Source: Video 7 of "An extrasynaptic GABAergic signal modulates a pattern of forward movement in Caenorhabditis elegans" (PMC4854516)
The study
The authors ask how head motor neurons shape the side-to-side (dorsal-ventral) bending of the head while the nematode crawls forward. They combine laser killing of identified neurons, mutants, calcium imaging and optogenetics, and measure how the animals move.

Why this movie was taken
It is an example of an animal lacking the SMD neurons, cholinergic motor neurons that innervate head and neck muscles. In a wild-type animal, SMDD and SMDV were killed with a laser; the methods say ablations were done in L1-L2 larvae and animals were tested as adults. One worm crawls freely on an agar plate; the methods describe plates without food. It is filmed under infrared light from an LED ring, so the worm looks bright on a dark background; brightness does not report neural activity. The plate sits on a moving tracking stage, so jumps in position may come from the stage. Camera 30 Hz, every 6th frame saved (about 5 per second), but the movie's playback timing is not stated. Single panel, no clock, scale bar or labels; head and tail are not marked.

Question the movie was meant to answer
How do the head and body move during crawling in an animal without SMD neurons?

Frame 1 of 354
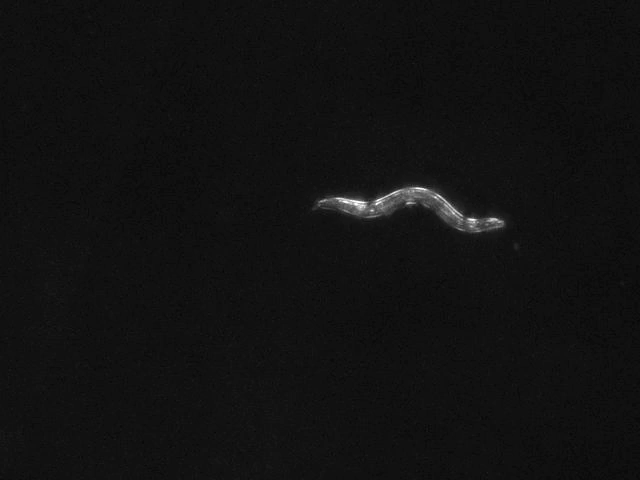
The animal is an adult *C. elegans* that should crawl by passing dorsal-ventral bends along its body. Body-wall muscles run in dorsal and ventral bands under the cuticle. Cholinergic motor neurons contract one side, while GABAergic neurons relax the other, and the hydrostatic skeleton turns this imbalance into a bend. In forward crawling, bends normally begin at the head and travel tailward, and the body pushes against the agar. Other work suggests that proprioceptive coupling helps each segment follow the bend ahead of it.

SMDD and SMDV normally excite opposing dorsal and ventral head and neck muscles. Both were killed in the larva, so the movie tests whether the remaining circuits, such as the RMD and RME head motor neurons and the ventral cord, can still swing the head and supply the body with a regular wave.

At this moment the body holds three bends of alternating direction, deepest through the midbody, so trunk muscles can still contract in opposite phase along its length without SMD. One end thins to a fine, faint point, probably the tail; the blunter opposite end is probably the head, and it is only gently bent. A single posture cannot show whether the wave is travelling or whether head bending is reduced.

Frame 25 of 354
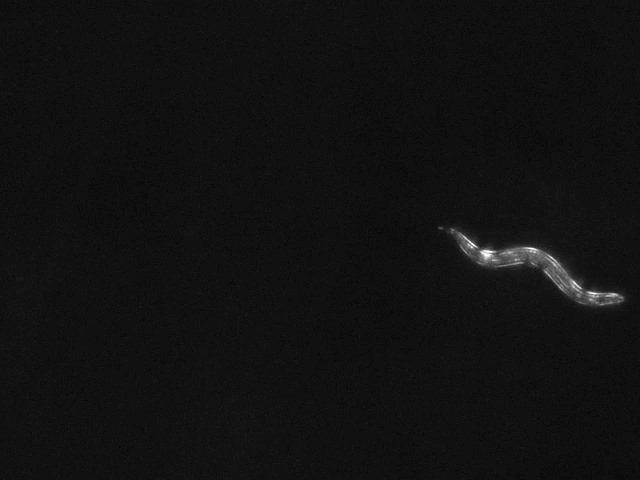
The worm is crawling forward with a regular head-to-tail wave, so killing SMD has not abolished the wave or its thrust. New bends appear at the blunt end and pass through the trunk to the tapered end, and the blunt end leads past a speck on the agar, which supports it being the head. Dorsal and ventral muscles must therefore still contract in alternation and in sequence, probably through ventral cord motor neurons and proprioceptive coupling.

The head still swings to both sides, completing about two cycles: similar postures recur roughly every 12 frames, or about 2.4 s if each movie frame is one saved frame. Flexion looks sharper toward one side than the other, though sparse sampling could miss the opposite peak. Remaining head motor neurons such as RMD probably drive these swings, with passive mechanics possibly contributing. Without a wild-type comparison, the movie cannot yet show whether head bending is reduced.

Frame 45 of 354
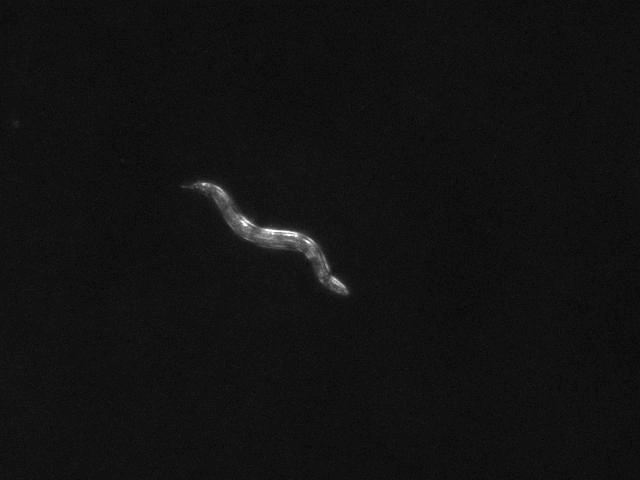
The worm keeps crawling forward with a steady rhythm, and the head reverses before the neck does. Twice, while the neck is still flexed to one side, the head tip has already begun bending back (frames 32 and 44). These matching postures are about 12 frames apart, close to the earlier period. Surviving head motor neurons, perhaps RMD and RME, probably switch the most anterior muscles first, with ventral cord circuits carrying each bend tailward.

The neck bend visible at frame 28 lies well back in the trunk by frame 42. From frames 32 to 42, while an agar speck holds still, that bend stays nearly fixed on the substrate as the body slides through it, so the wave gives thrust with little slip. At frame 45 the same posture returns, but against the agar specks both ends are now about 40% of a body length farther on, roughly one cycle's travel at this pace. A whole cycle was therefore probably lost around the stage move, and the wave continued through it.

Head flexion again looks deeper toward one side, and the body axis tilts slightly toward that side. Uneven head bending may therefore be steering a gradual turn, though so short a stretch cannot establish a bias or tie it to SMD loss.

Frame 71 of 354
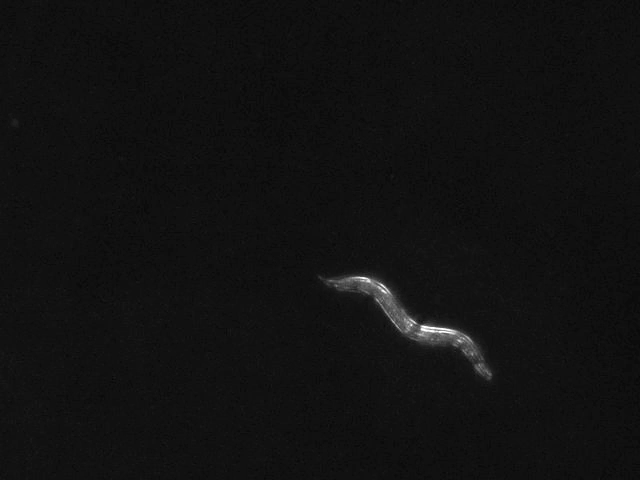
The surviving circuits keep up a stable forward rhythm, and the worm now travels nearly straight. With the agar speck holding still, the animal covers roughly three quarters of a body length in two cycles, and its long axis hardly rotates. The gradual turn suggested earlier therefore did not continue over this interval.

The head tip reverses ahead of the neck again at frame 58, 13 frames after frame 45. The next cycle may be slightly longer, since the posture at frame 71 has not quite reached this phase.

One bend can be followed along nearly the whole worm. It forms behind the head at frame 45, lies in the midbody by frame 58 and nears the tail by frame 67, staying almost fixed on the agar while the body slides through it. Each muscle region thus repeats the bend ahead of it after a delay, as expected if ventral cord motor neurons and proprioceptive coupling relay it, though the movie cannot separate these. SMD is not required for this propagation; reduced head amplitude remains untested.

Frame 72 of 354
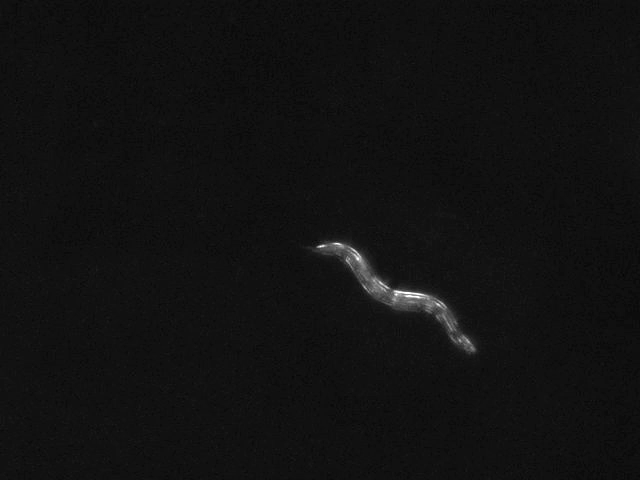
The worm goes on crawling forward as the head tip turns back while the neck stays flexed, starting another half-swing. The most anterior muscles go from following the neck's bend to angling the other way. Against the agar specks both ends have advanced about 7% of a body length, roughly two frames' worth, so a little time was probably lost around the stage move and the switch is less abrupt than it looks. The same phase was seen at frames 32, 45 and 58, so the head rhythm persists without SMD, at about 13 to 15 frames per cycle. Surviving head motor neurons such as RMD probably time the switch, though elastic recoil as anterior muscles relax could contribute.

The rear bends have moved closer to the tail, and the upturned tail tip of the previous frame has straightened as its bend runs off the end. The trunk wave is therefore still going tailward, and the worm's apparent rearward and sideways shift is stage motion, not a reversal.

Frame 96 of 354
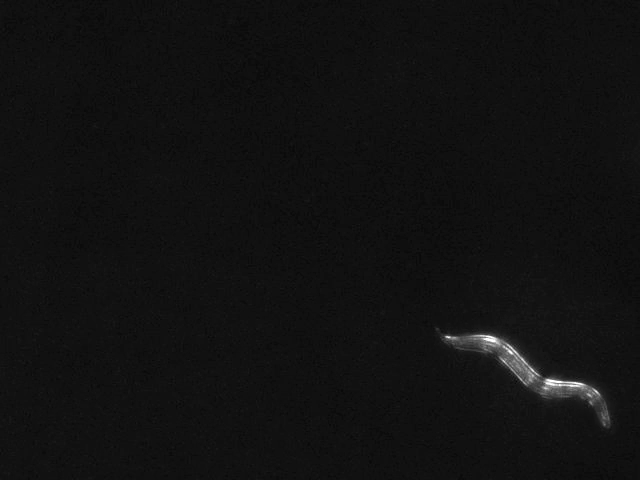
The motor circuit runs through nearly two more forward cycles without a pause or reversal. Head and body postures nearly recur about every 12 frames (76 and 88, 80 and 92), and the head at frame 96 is flexed hard to one side just before the tip turns back, slightly behind its phase at frame 84. This fits a period of about 13 frames.

One bend arises behind the head at frame 76 and reaches the tail region by frame 92 while hardly shifting in the field, and the next forms ahead of it at frame 88. The body therefore threads through its own bends with little slip, advancing roughly three quarters of its length. This assumes a still stage, which the smooth progress supports.

Head flexion still looks deeper toward one side, yet travel stays almost straight. Any imbalance among the remaining head motor neurons is evidently too small to steer here, or trunk bending offsets it; sparse sampling could exaggerate the difference.

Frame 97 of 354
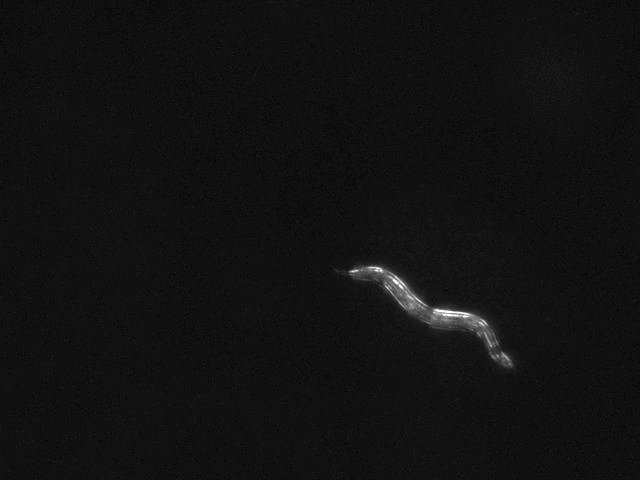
The anterior head muscles switch sides again while the neck stays flexed, starting the next half-swing, as forward crawling continues. At frame 96 the tip still follows the neck's bend; by frame 97 it angles sharply the other way, with the kink confined to the last short stretch of the head. Against the agar specks both ends have advanced about 7–8% of a body length, two to three frames' worth, so some time was probably lost here and the switch was not instantaneous. The same phase appeared at frame 72, two cycles earlier, so the head keeps a period of about 13 to 14 frames without SMD. A switch that begins at the tip suggests that the muscles nearest the nose get separately timed input, perhaps from surviving RMD or RME neurons, while the neck holds its earlier bend.

Meanwhile the trunk bends lie closer to the tail, and the tail tip straightens as its bend runs off the end. The apparent jump rearward is stage motion rather than a reversal. The movie still cannot show whether head amplitude is reduced.

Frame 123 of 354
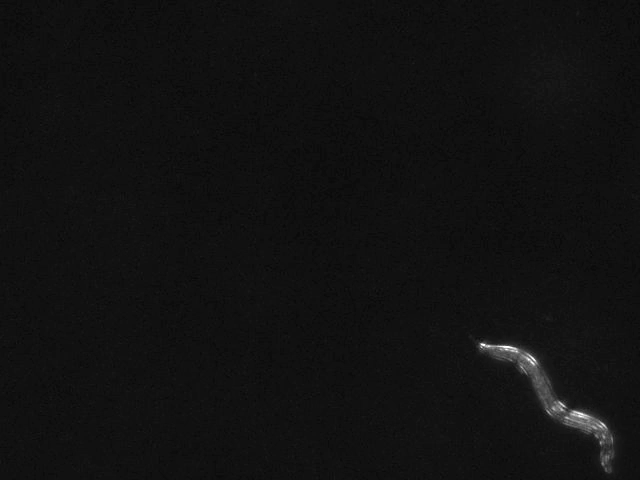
Without SMD, the worm now begins to turn gradually while its rhythm stays intact. At matching phases (frames 97, 110 and 123), with the head flexed hard to one side and the tip turning back or close to doing so, the tail-to-head axis has rotated about 15° toward the deeper-flexing side. The opposite-phase postures at frames 106 and 119 tilt the same way, so this is not just the axis wobble within a cycle. This revises the earlier inference that the imbalance is too small to steer: its effect probably varies over time. Stronger or longer contraction on one side of the head, passed into the trunk, would cause such a curve, though one animal cannot tie it to SMD loss.

The bend behind the head at frame 97 reaches the tail by frame 110–114 with only slight slip, and its successor follows. Head timing and trunk propagation therefore remain coupled at about 13 frames per cycle, while the path curves.

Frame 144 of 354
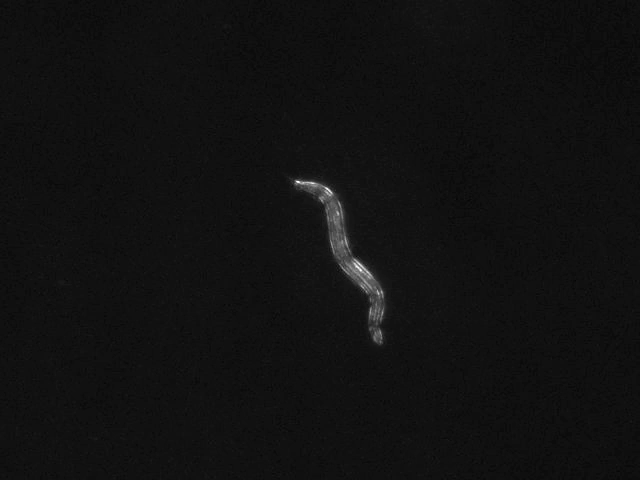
The worm keeps crawling forward throughout, and its path goes on curving gently. Bends run tailward through frame 141 with a rhythm of about 14 frames (123 matches 137, 127 matches 141). Matching postures show the axis turning about another 8° toward the same side as before, so the uneven steering persists without upsetting the rhythm.

Between frames 141 and 142 part of the behaviour is missing. Against the agar specks both ends are suddenly about 36% of a body length farther forward, about one cycle's travel, and the axis has turned a few degrees more. The longer hook at the tail by frame 144 is therefore a later bend arriving there, not the earlier one moving back toward the head, and the resemblance to frame 137 reflects the next cycle. The bends that follow, from 142 to 144, again shift tailward.

Head swings and trunk waves thus stay coupled here, with ventral cord circuits probably relaying each bend as before. The animal gives no sign of stopping or backing in what was recorded.

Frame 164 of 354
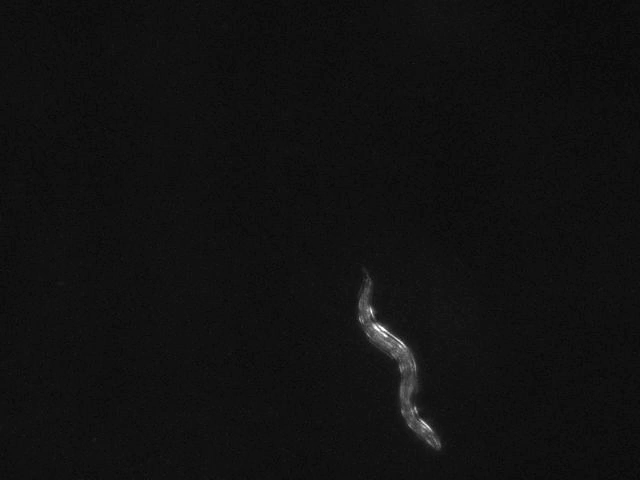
The worm crawls forward in a regular run, with head and trunk rhythms still coupled without SMD. From frame 144 onward the blunt head leads and the body slides through bends that stay almost fixed on the agar, advancing a little more than half a body length. The bend behind the head at frame 144 reaches the tail region by 157–161, and a new one forms ahead of it.

The head completes one swing to each side: the tip turns back at 144, flexes that way by 147–151, reverses by 154, bends deeply the other way at 154–157 and turns back again by 158–161. Frame 164 resembles a phase slightly before 151, giving a cycle of about 13–14 frames, as before. Surviving head motor neurons such as RMD probably keep this time, with ventral cord motor neurons and proprioceptive coupling relaying each bend.

The body axis rotates only about 5° between frames 144 and 161, so the curve seen earlier has largely faded. SMD loss has not locked this animal into a steady turn.

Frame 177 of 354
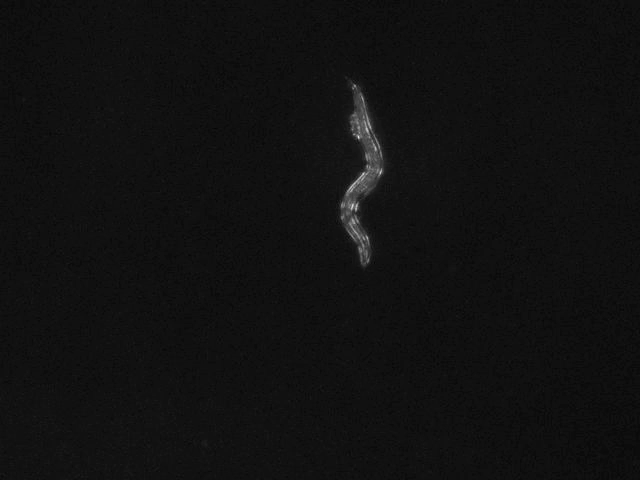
The worm makes another forward cycle without SMD, and its anterior muscles again lead the neck. The head is flexed strongly to one side at 165–168, straightens by 170–171 and angles the other way by 173. Meanwhile, a midbody bend passes into the hind body while shifting little on the agar, so relay along the trunk remains intact.

Between frames 176 and 177 a longer stretch of behaviour is missing. Against the agar specks both ends are about 40% of a body length farther on, about a cycle's travel, and the axis has swung nearly 20° further toward the side of the earlier turns. Most of this turn was therefore made unseen, so which head swing steered it cannot be told.

A clump the size of two or three eggs now lies against the hind body, on the turning side. That patch of agar was bare when the worm reached it, so the animal probably laid the eggs in the missing time as its vulva passed. The vulva is ventral, which suggests that this animal turns ventrally. In other work VC motor neurons slow the body around egg release (PMC5142809); whether that happened here cannot be seen.

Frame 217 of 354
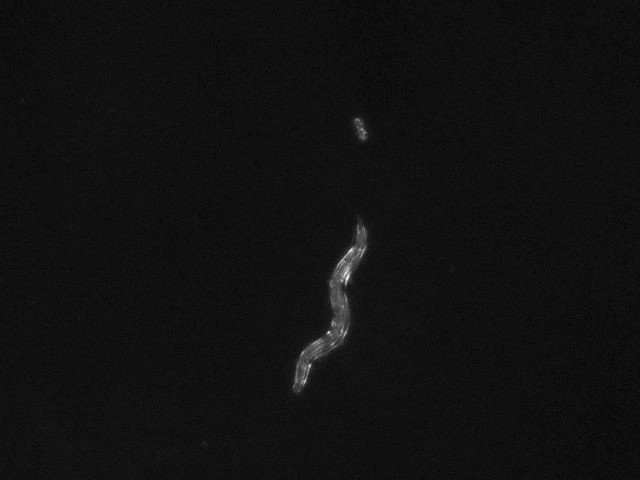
The worm crawls unusually slowly, backs up briefly, then restarts. The probable egg clump holds still on the agar. Against it, the body advances about 2% of its length per frame up to 202, compared with nearly 3% before, and one head swing cycle stretches to about 18 frames (181 to 199). From 203 to 207 both ends draw back about 10% of a body length, and the trunk bends run headward along the body while staying nearly fixed on the agar, so this is a true reversal. Tailward waves return at once, and by 217 the worm has regained all it lost.

In other work AVA and A-type motor neurons drive backing (PMC5780044). Switching into and out of a reversal evidently works without SMD. VC motor neurons slow the body during egg release, but elsewhere speed recovers immediately afterwards (PMC5142809), so the long slow phase here probably has another cause, such as a general dip in forward drive.

The head stays flexed toward the turning side from about 193 to 213, relaxing only partly near 203, so head and trunk rhythms falter together. The body axis rotates about 10° between similar phases (190 and 217) toward that side, and the held flexion may have contributed.

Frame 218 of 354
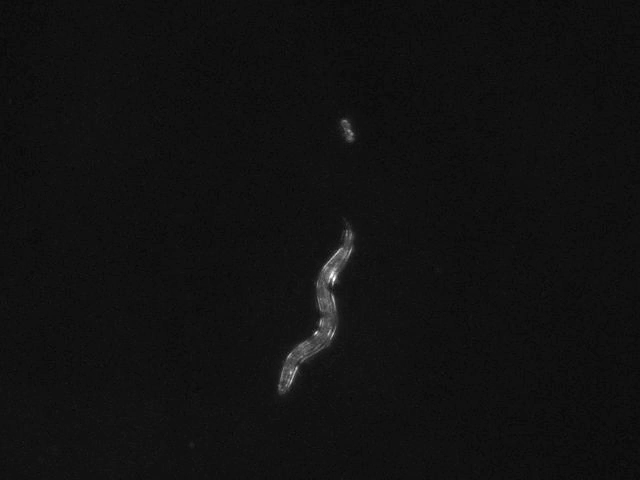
The worm is still in forward crawling after its brief reversal, but only a small part of a cycle passes here. The probable egg clump and a faint speck on the agar shift sideways together with the animal, so the shared displacement comes from the stage. Measured against these markers, the trunk bends stay almost where they were and the tail is drawn slightly forward. The head tip moves slightly sideways, with little detectable forward advance, so this single step cannot show whether the worm has regained full speed.

The tail tip curves further to one side as the bend ahead of it approaches. This is probably the late, passive-looking end of the tailward wave, although active contraction of tail muscles is also possible. The head stays gently angled and its tip has not switched sides. The nearly unchanged posture means there is no new evidence on head rhythm or on the effect of SMD loss.

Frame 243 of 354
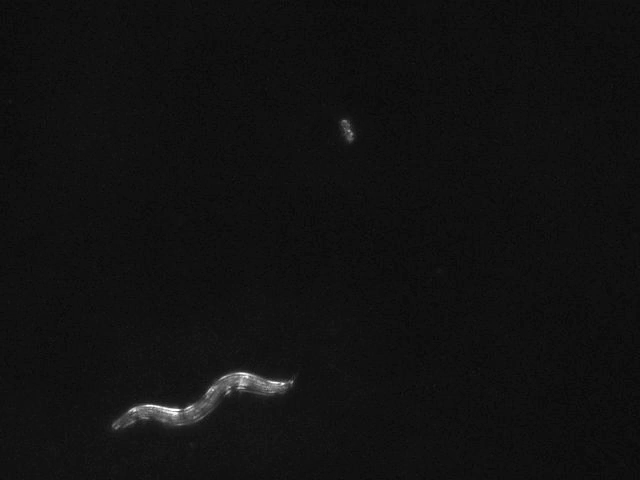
The worm makes a sharp turn during forward crawling, and an imbalance between successive head bends sets it. The swing away from the turn, made just after the restart (214–218), forms normally at the head but fades as it passes into the trunk and is almost gone by 225. The next swing, toward the turning side, is deep: the tip starts to turn at frame 222, and by 224–226 the head and neck are bent strongly. That bend stays nearly fixed relative to the probable egg clump while the trunk slides through it, reaching the tail region by 239. With one side relayed fully and the other hardly at all, the body axis rotates about 50°, far more than in earlier turns.

The following swing to the same side, at 237–239, is shallower, so this was a transient boost rather than a lasting bias. Surviving head motor neurons such as RMD or RIV may have supplied the extra contraction. SMD is evidently not essential for a deep steering bend here, although average amplitude could still be reduced.

Matching head phases (222 and 235, 226 and 239) are 13 frames apart, and the worm advances about three quarters of its length, so rhythm and speed have recovered from the reversal.

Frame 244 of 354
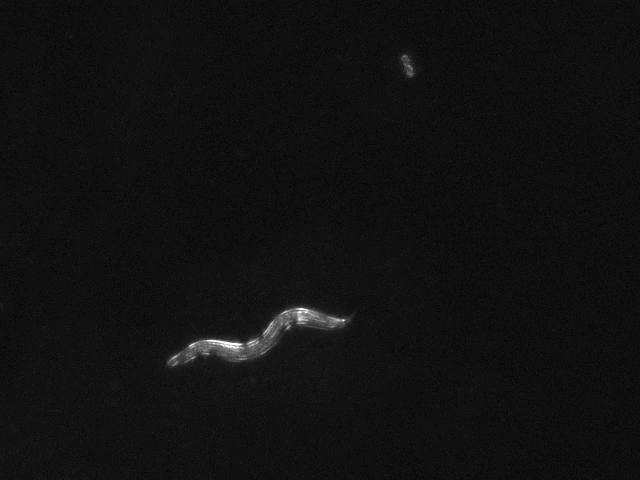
The worm keeps crawling forward at about its recovered speed, and almost all of its large jump in the field comes from the stage. The probable egg clump shifts with the animal by nearly the same amount. Measured against that clump, the head tip gains only about 2–3% of a body length, close to the per-frame advance expected from recent cycles, though a single step is near the measuring error. The midbody bends barely move on the agar, so the trunk is still sliding through them with little slip.

The head stays flexed gently to the same side and its tip has not clearly switched, so the anterior muscles are still within one half-swing. The turn-back seen at several earlier stage jumps is not evident here, so those jumps need not coincide with that phase. The fine tail end straightens slightly, as expected when a tailward bend runs off, but the change is small. This step adds no evidence on whether losing SMD reduces head amplitude.

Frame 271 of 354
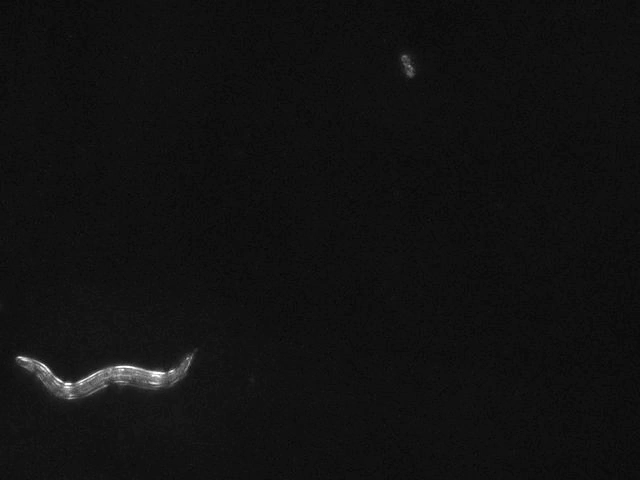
The worm crawls steadily forward through almost two cycles, with no pause or reversal, so head and trunk rhythms remain coupled without SMD. The probable egg clump holds still, so the advance of about three quarters of a body length is real and close to the earlier speed. The bend formed just behind the head at frame 253 hardly shifts on the agar while the body slides through it, lying near the tail by 271. Thrust therefore still comes with little slip.

The cycle is somewhat longer, roughly 14–16 frames (head posture at 267 resembles 253, and 262 falls between 244 and 249). The latest swing also lasts longer: at 257 the tip had clearly flexed back, but at 271 the head stays bent and its tip is only beginning to level. The axis has rotated about 10° toward that side between 253 and 267. Surviving head motor neurons probably vary the duration of each half-swing, which could steer gently, though this does not measure amplitude loss from SMD ablation.

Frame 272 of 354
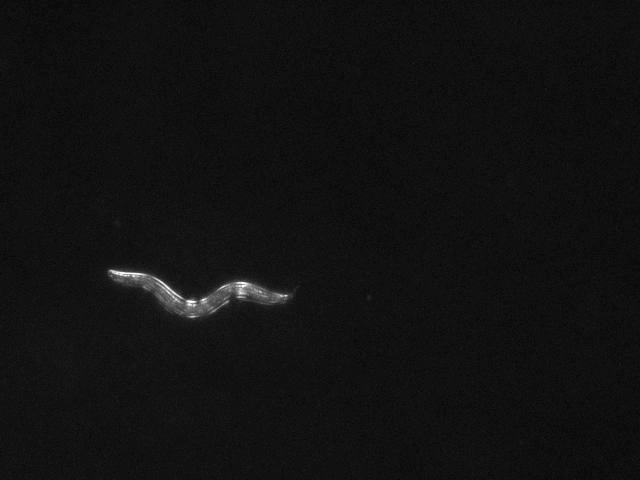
The worm is still crawling forward, but it has travelled too far for one saved frame, so some time was probably lost around the stage move. Two faint specks on the agar shift together and give the stage displacement. Against them, the body has advanced by roughly 11% of its length, about four frames' worth at the recent pace, while the two main trunk bends hardly move. A sudden burst of speed is possible but less likely.

Meanwhile the anterior muscles have carried on the half-swing: the head has levelled against the still-slanted neck, forming a new bend opposite to the one behind it. This new bend is shallow for a swing to this side. The rearmost bend is running off the tail, leaving only the fine tip curved.

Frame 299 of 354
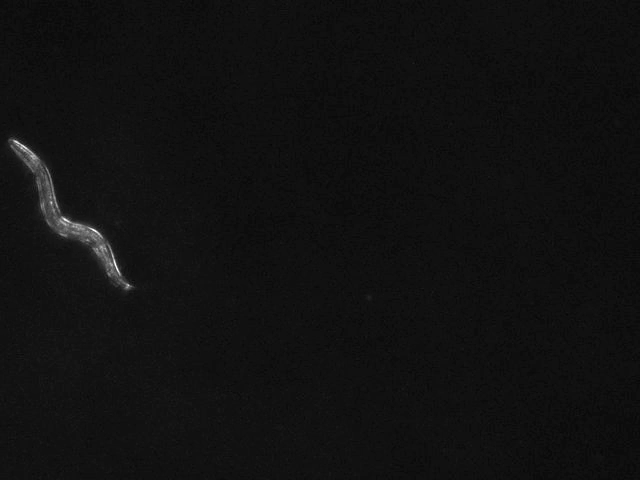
The worm makes a strong, sustained turn while crawling forward, and uneven head swings build it. With the agar speck still, the head and neck bend strongly toward the turning side at frames 277 and 290, only slightly more than usual. The opposite swings are the weak ones: the bend away from the turn is less than half its usual depth at 273 and still shallow at 285. Matching postures (277 and 290, 281 and 295) each show the axis rotating about 25°, for roughly 45° in all, toward the same side as the gentle turn before 271. Here the bias lasts at least two cycles, unlike the single deep swing at 226.

The neck bend of frame 277 reaches the tail region by 295 with slight rearward slip, so each trunk region repeats the head's uneven bending and the body follows the curve. The period is again 13–14 frames, with no pause or reversal.

Surviving head motor neurons, perhaps RMD or RIV, probably drive the muscles on the side away from the turn less, or relax them sooner, rather than simply driving the turning side harder. Steering can thus change without SMD and without upsetting the rhythm, although normal steering precision is untested.

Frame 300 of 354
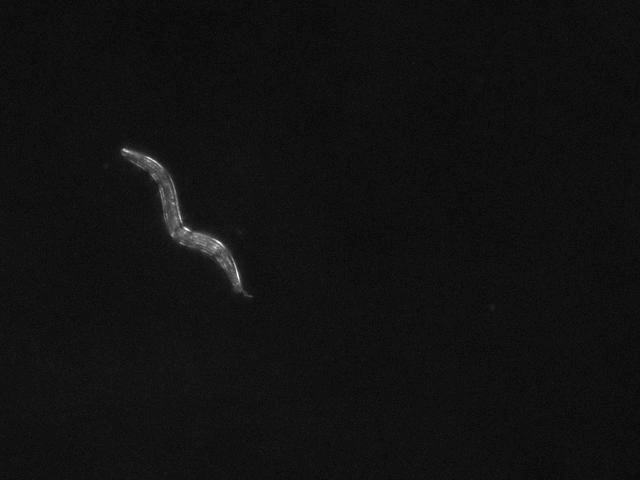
The worm carries on crawling forward while its head deepens the swing away from the recent turn. Surviving head motor neurons are evidently still driving anterior muscles on that side, or those muscles are still shortening from earlier drive. The angle between the front of the head and the neck grows by roughly 40%, reaching about the usual depth for swings to this side. After two weak swings, the balance between the sides is therefore being restored.

The agar speck shows that most of the jump is stage motion. Relative to it, the head gains about 6% of a body length and the tail somewhat less. That is one to two frames' worth at the recent pace, so a little time may have been lost. The neck and trunk bends barely move on the agar, so thrust continues with little slip. The fine tail tip still keeps the curve of the last departing bend. Whether losing SMD reduces peak head bending remains untested.

